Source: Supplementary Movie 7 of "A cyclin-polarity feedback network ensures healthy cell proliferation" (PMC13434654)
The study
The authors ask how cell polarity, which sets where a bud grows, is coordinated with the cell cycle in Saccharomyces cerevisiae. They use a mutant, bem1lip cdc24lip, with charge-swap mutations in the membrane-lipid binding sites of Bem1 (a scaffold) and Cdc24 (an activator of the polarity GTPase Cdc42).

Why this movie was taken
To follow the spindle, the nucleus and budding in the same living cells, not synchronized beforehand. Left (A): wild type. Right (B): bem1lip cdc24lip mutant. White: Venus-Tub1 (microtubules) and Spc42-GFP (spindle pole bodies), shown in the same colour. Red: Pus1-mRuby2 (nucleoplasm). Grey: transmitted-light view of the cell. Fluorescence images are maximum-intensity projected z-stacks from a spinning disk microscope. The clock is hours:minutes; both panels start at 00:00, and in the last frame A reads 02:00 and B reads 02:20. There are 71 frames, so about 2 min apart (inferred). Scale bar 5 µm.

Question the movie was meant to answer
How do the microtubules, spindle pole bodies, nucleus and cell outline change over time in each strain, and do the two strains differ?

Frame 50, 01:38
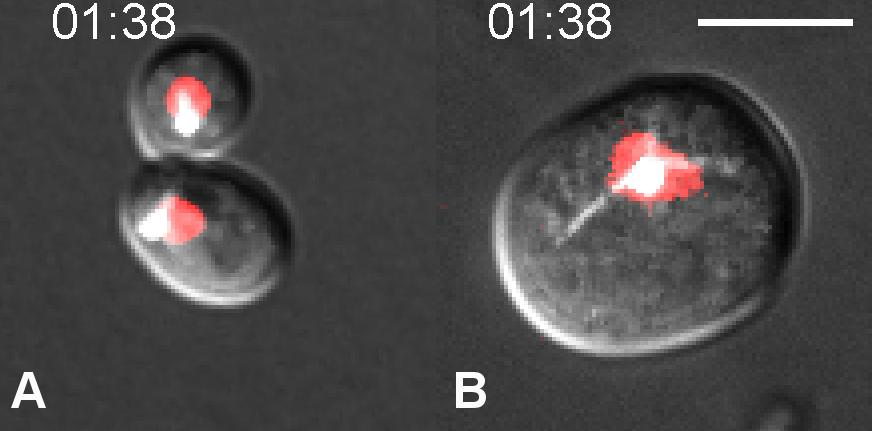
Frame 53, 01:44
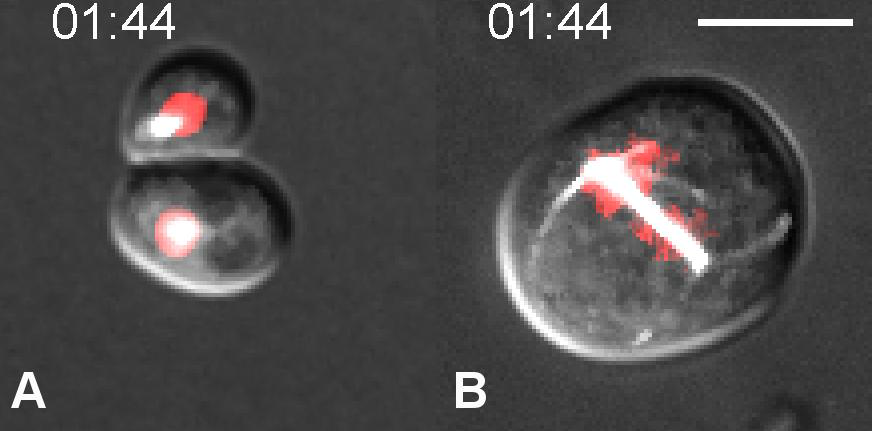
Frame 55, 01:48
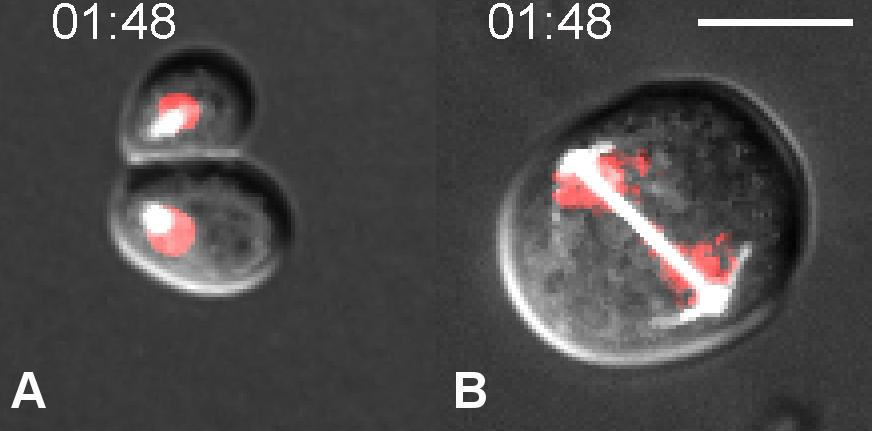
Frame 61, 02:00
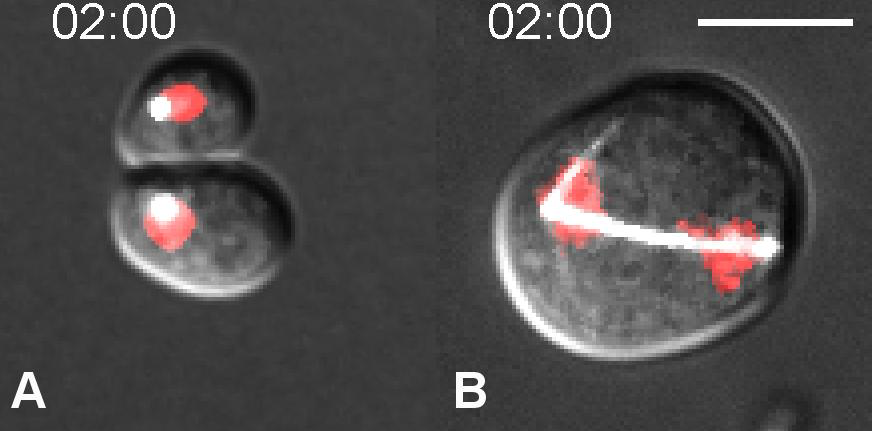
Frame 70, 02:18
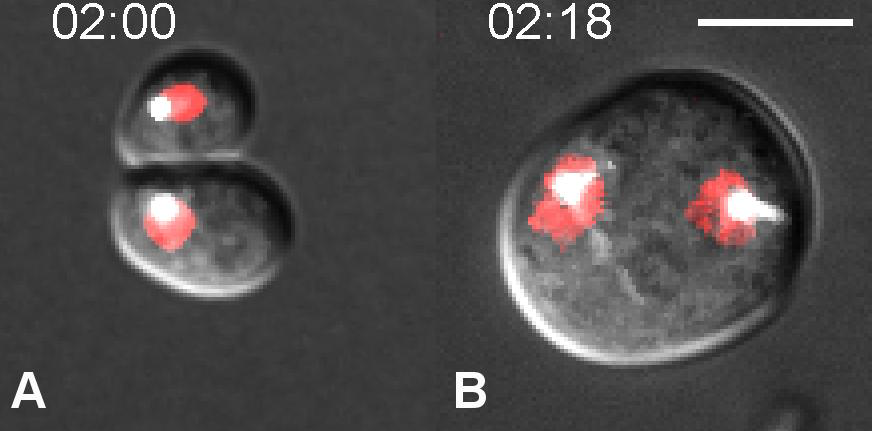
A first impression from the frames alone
Mitotic exit on a near-wild-type schedule although neither pole ever entered a bud. Seen: the mutant spindle elongates from 01:40-01:44, stays inside one outline and has come apart by 02:06, about 22-26 min later, against about 20-24 min in the wild-type cell. Known: in budded cells, a spindle that stays in the mother normally holds late anaphase through Kin4 and the spindle position checkpoint. Inference: without a bud the checkpoint may be ineffective. Lte1 may be loose in one common cytoplasm, Kin4 may not load on the poles, or repeated microtubule contact with a neckless cortex may fail to generate the signal. The preceding wait seems to come before anaphase rather than after it, so the two restraints may respond differently to lost polarity.

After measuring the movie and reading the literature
A budless yeast cell can leave mitosis
One yeast cell that never grew a bud took its division spindle apart about 24 minutes after stretching it, close to the normal 20 minutes, but three budless cells of the same mutant in other movies seemed to lose the mitotic protein Clb2 late, and one had not lost it when filming stopped.

What is missing comes first. The claim that the spindle position checkpoint fails without a bud needs breakdown times from many unbudded cells, an exit marker in the same strain, and checkpoint deletions. None can be run here. The partial test that could be run, Clb2 loss in other movies, went partly against a normal schedule.

A budding yeast cell normally leaves mitosis after one spindle pole has entered the bud. The first reader saw a budless mutant cell take its anaphase spindle apart on a near-normal schedule. The observation holds in 1 of 1 mutant cell. Its spindle signal grew from 1.6 µm at 01:38 to 5.2 µm at 01:44 and over 7 µm by 01:48, was continuous at 02:04 and broken at 02:06, 22-26 minutes after onset. The single wild-type cell took 20-24 minutes. Supplementary Fig. 3e appears to print these same two cells.

Was this mitotic exit? This strain has no exit marker. In Movies 4 and 6 three unbudded mutant cells could be followed with Clb2. One lost Clb2 and rebuilt Clb5 in both nuclei, which is exit and re-entry without a bud. One had fallen to 32% when its panel froze. One still held 84% when filming stopped, 15-25 minutes after elongation, and could be in a hold. 

The schedule is less normal by this measure. Wild-type and budded cells fell below about a fifth of peak 15-20 minutes after elongation; the complete unbudded case took 25-35 minutes. Uncertain onset, higher starting Clb2 and display saturation could explain some of that.

Falk and colleagues, the nearest paper opened, measured 19.2 ± 4.8 minutes for aligned spindles and 65.9 ± 51.7 minutes for mispositioned spindles in budded cells. One 24-minute cell fits the first group but cannot exclude the second.

So an unbudded cell can leave mitosis; this was seen, and the paper plots it in Fig. 1h. That unbudded cells generally escape a long hold is untested. So is the mechanism: Cdc42 effectors place Lte1 and Elm1 sits at the neck, but no such protein was imaged.

The paper reports anaphase without a daughter and multinucleate cells. In the passages searched it neither measures anaphase-to-exit time nor mentions the position checkpoint. What is left as new is one timing in one cell.

Decisive test: score spindle breakdown and Cdc14 release in many unbudded cells with and without BUB2 or KIN4, beside budded mutant cells with misplaced spindles.

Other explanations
(a) The checkpoint is intact and gives a short or variable hold. For: late Clb2 loss in Movie 4 unbudded cells and no clear loss in Movie 6 C; one 24 min cell cannot exclude a distribution of 65.9 +/- 51.7 min. Against: Movie 4 C completes exit and restarts Clb5. About 0.35. (b) The spindle came apart mechanically rather than by exit. For: 7-8 µm, bowed just before it parted, and no exit marker in this strain. Against: both halves are gone within 2-4 min in both-pole fashion, as in wild type. About 0.15. (c) The Clb2 lag reflects only a higher starting level and saturated display. For: peak overlay signal 2-3 times WT. Against: it stayed near peak for 10-15 min after elongation before falling. Undecided, about 0.5. (d) The polarity mutations act on checkpoint proteins directly (for example through Cdc42 and Lte1) rather than through the missing bud; not separable here. (e) Display artefact or frozen frames: rejected for the measured windows.

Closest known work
Nearest opened: PMC4887205 (Falk 2016, passages). SAME: anaphase timed by spindle breakdown; aligned 19.2 +/- 4.8, mispositioned 65.9 +/- 51.7 min; 9% inappropriate exit; argues that pole entry into the bud triggers exit. DIFFERS: its mispositioned-spindle measurements are in cells with a bud. LEFT AS NEW: only a timing, anaphase onset to spindle breakdown in one cell with no bud. PMC3004881 (checkpoint review, passages): Cdc42 and effectors promote exit by targeting Lte1 to the bud cortex and interfering with Bfa1-Bub2; Elm1, needed for Kin4 activity, sits at the bud neck, though whether that location matters is called less clear; no unbudded timing in passages read. PMC1459270 (opened by keyword): no match for unbudded, Cdc42 or cdc24. PMC5286211 and PMC7876276: abstract only. From memory, not tested: cdc24 and cdc42 mutants become multinucleate without buds, which would already imply repeated exit without a bud.

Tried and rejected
Automatic white length as a breakdown timer failed when the midzone dimmed (mutant 01:58 and 02:02-02:04; WT from 01:04), so breakdown was timed by eye. Supplementary Fig. 3e as a second tubulin example: rejected, apparently the same cell. Movies 8 and 9 as repeats: rejected, no exit marker. Frozen panels: WT after 02:00 in the main movie, and padded panels elsewhere, including Movie 4 B after 03:15, were excluded. Movie 6 C Clb2 dip at 03:25-03:30 before anaphase (to 20%, then recovery) not used; probably focus. My first version gave the Movie 6 C and Movie 4 Clb2 lags too firmly; the ranges now include the uncertainty in elongation start.

